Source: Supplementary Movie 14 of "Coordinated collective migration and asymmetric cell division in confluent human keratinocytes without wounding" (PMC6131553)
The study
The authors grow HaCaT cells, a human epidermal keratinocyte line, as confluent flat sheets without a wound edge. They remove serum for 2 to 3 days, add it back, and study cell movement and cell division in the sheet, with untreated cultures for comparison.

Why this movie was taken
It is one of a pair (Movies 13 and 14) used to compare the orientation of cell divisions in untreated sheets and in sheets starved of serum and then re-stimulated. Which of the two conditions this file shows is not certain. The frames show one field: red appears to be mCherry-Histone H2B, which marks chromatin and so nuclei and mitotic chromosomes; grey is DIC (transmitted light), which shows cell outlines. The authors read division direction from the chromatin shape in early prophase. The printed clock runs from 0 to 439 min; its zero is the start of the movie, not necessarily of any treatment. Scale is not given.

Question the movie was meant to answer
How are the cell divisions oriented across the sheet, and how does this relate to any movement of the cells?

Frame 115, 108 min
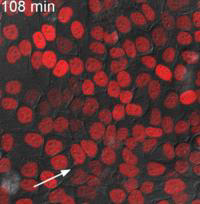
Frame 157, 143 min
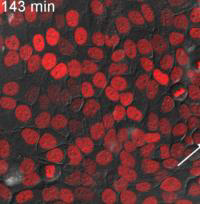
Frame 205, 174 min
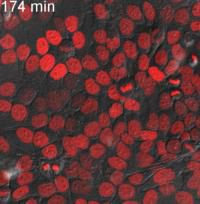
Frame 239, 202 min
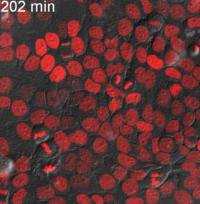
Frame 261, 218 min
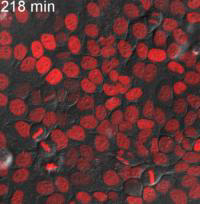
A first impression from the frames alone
Prophase arrow axes cluster on one diagonal although anaphase axes do not. Seen: I could read 11 arrow axes in the sheets (108, 143, 158, two at 192, 215, 258, 340, 343, 391 and 417 min). Nine lie within roughly 20-55 degrees of the same diagonal; only the 258 and 340 min arrows fall clearly outside. The 4 min cell and the central cell that splits at 196 min divided close to their arrows on a different diagonal, so the clustering is partial. The notes find anaphase axes widely spread and several plates turning off their arrows. Inference: prophase nuclei may share a sheet-level orientation (anisotropic tension or cell shape) that spindle rotation then scrambles. If so, scoring division direction in early prophase would report more alignment than the divisions deliver. Arrow-drawing habit, selection of cells and small numbers are strong alternatives, and the clustering was noticed after the fact.

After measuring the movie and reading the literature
Early division arrows favour one diagonal only weakly
In one sheet of untreated human skin cells, 10 of the authors' 15 marks of early division direction lie near one diagonal, a borderline lean that four overlooked marks weaken, and the early mark only roughly predicts how a cell finally splits (more than 30 degrees off in 5 of 13 cells).

What is missing comes first: unmarked prophase cells were not scored blind, cell shape and tension were not measured, and there is no second untreated movie with arrows. All claims below concern one untreated field, with one treated field for comparison.

The movie shows unstarved HaCaT cells. Each arrow marks the expected pole axis in early prophase, drawn through the open side of the U-shaped chromatin (Fig. 4g), not the nucleus's long axis.

The lean is there but overstated. The movie holds 15 arrows; the reader tallied 11, and three of the four omitted lie on the other diagonal. Axial resultant falls from 0.68 (p=0.004) to 0.40 (p=0.09). Ten of 15 lie within 18-57°. Omnibus tests are borderline (p=0.016-0.03), and weaker (0.03-0.06) without one of two adjacent cells marked together. Chromatin short axes agree with the arrows within 22° in 11 of 14 cells; three failed on segmentation. Drawing habit is therefore unlikely to be the whole cause.

The contrast with anaphase is not established. Twenty anaphase axes give a resultant of 0.35 around 104° (p=0.09). In paired cells no difference in clustering is detected (0.31 against 0.26, n=13, p=0.71). Some results point the other way: 0.38 against 0.19 in the first 11 pairs (p=0.19), 0.70 against 0.40 in eight Movie 13 cells (difference untested), and a shift in mean direction (p=0.017-0.046). A moderate loss of alignment could be missed. Interphase nuclei share no axis (resultant 0.08).

Individual cells do turn. Prophase and anaphase axes differ by 29° on average, against 45° if unrelated (p=0.013), and 5 of 13 differ by more than 30°; in Movie 13 it is 3 of 8, with the same average. Prophase is a fair but imperfect guide. Published work makes this unsurprising: prophase centrosomes follow nuclear cues before cortical cues orient spindles (PMC10791920), and epidermal division angles stay uncommitted beyond metaphase (PMC6959978). That this mechanism acts here is inference.

The paper displays the material: Supplementary Fig. 5b shows 16 arrows and 4 unscored cells, Supplementary Fig. 4b shows lumpy untreated distributions with differing peaks, and the text says mostly random. I found no paired prophase-to-anaphase comparison there.

My conclusion: a small-sample lean sharpened by an incomplete count, plus ordinary spindle turning. Anaphase angles were read by eye and not blind.

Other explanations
1. Sheet-level prophase order later scrambled by spindle turning (first reader), about 17%. For: nominally tighter arrows than anaphase in both movies, and the mean-vector shift. Against: loss of clustering not significant (n=13, p=0.71); interphase nuclei share no axis (R=0.08); the field drifts only about 9-10 px net, partly from a splice frame. The decisive test, cell shape or tension against all prophase axes, was not run.

2. Arrow-drawing habit, about 5%. For: the adjacent 192 min arrows are nearly identical (39°, 38°). Against: chromatin short axes agree in 11 of 14 cells.

3. Selection of cells that got arrows, about 5%. For: Supplementary Fig. 5b leaves 4 of 20 prophase cells unscored (asterisks), and I found two more divisions (U8, U9) that I could not match to any panel. Against: asterisked cells lack a clear one-sided notch, so leaving them out looks rule-based (inference). Correction: the R=0.64, p=0.02 for nine 'unarrowed' anaphases in a check must not be used, because two of the nine are arrowed (390 min in the movie; I take U5 to be the 172 min figure cell). By hand from the same angles the other seven give R about 0.53, mean about 98°, approximate p about 0.14.

4. DIC shading or image artefact, about 3%. Arrows follow fluorescent chromatin; the DIC gradient axis is 137° here and 131° in Movie 13, not the arrow diagonal.

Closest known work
Nearest: PMC6131553 (source, opened): same cells and arrows, untreated angles plotted and called mostly random. Left over: the paired prophase-to-anaphase angle (13 cells here, 8 in Movie 13), which I did not find in the parts read.

PMC10791920 (opened, passages): in RPE-1 cells prophase centrosomes sit on the short nuclear axis through a nuclear cue independent of external cues; cortical LGN/NuMA cues act later. Same: early and final axes are set by separate steps. Differs: single micropatterned cells, not a sheet.

PMC6959978 (opened, passages): in mouse epidermis division angles stay uncommitted after metaphase and are corrected in telophase. Differs: planar versus perpendicular tilt, in tissue.

PMC11165716 (opened, passages): stress can reorient division in metaphase in fly epithelium. Differs: organism; shape and stress measured.

PMC5216124 (opened, passages): NuMA reaches E-cadherin adhesions after nuclear envelope breakdown.

PMC9371707 (opened, keyword check): later quiescence-exit study in keratinocyte sheets; passages give division frequency, not orientation.

PMC6381790 (abstract only): division follows cell shape set by tricellular junctions.

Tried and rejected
Automated two-blob anaphase readings often joined a daughter to a neighbouring nucleus; replaced by readings from magnified crops. The 390 min arrow was first paired with a round cell at (164,126) that ends as two bright dots; it lies on a prophase cell at the right edge and was re-paired. An early 122° guess for the 143 min cell became 47° on magnification. A single 37° window gave p=0.005 but its width came from the data; I rely on the multi-width scan (p=0.03). The nine-cell 'unarrowed' anaphase statistic is withdrawn because two of the nine are arrowed. U2 and a doubtful pair U10 were unreadable.

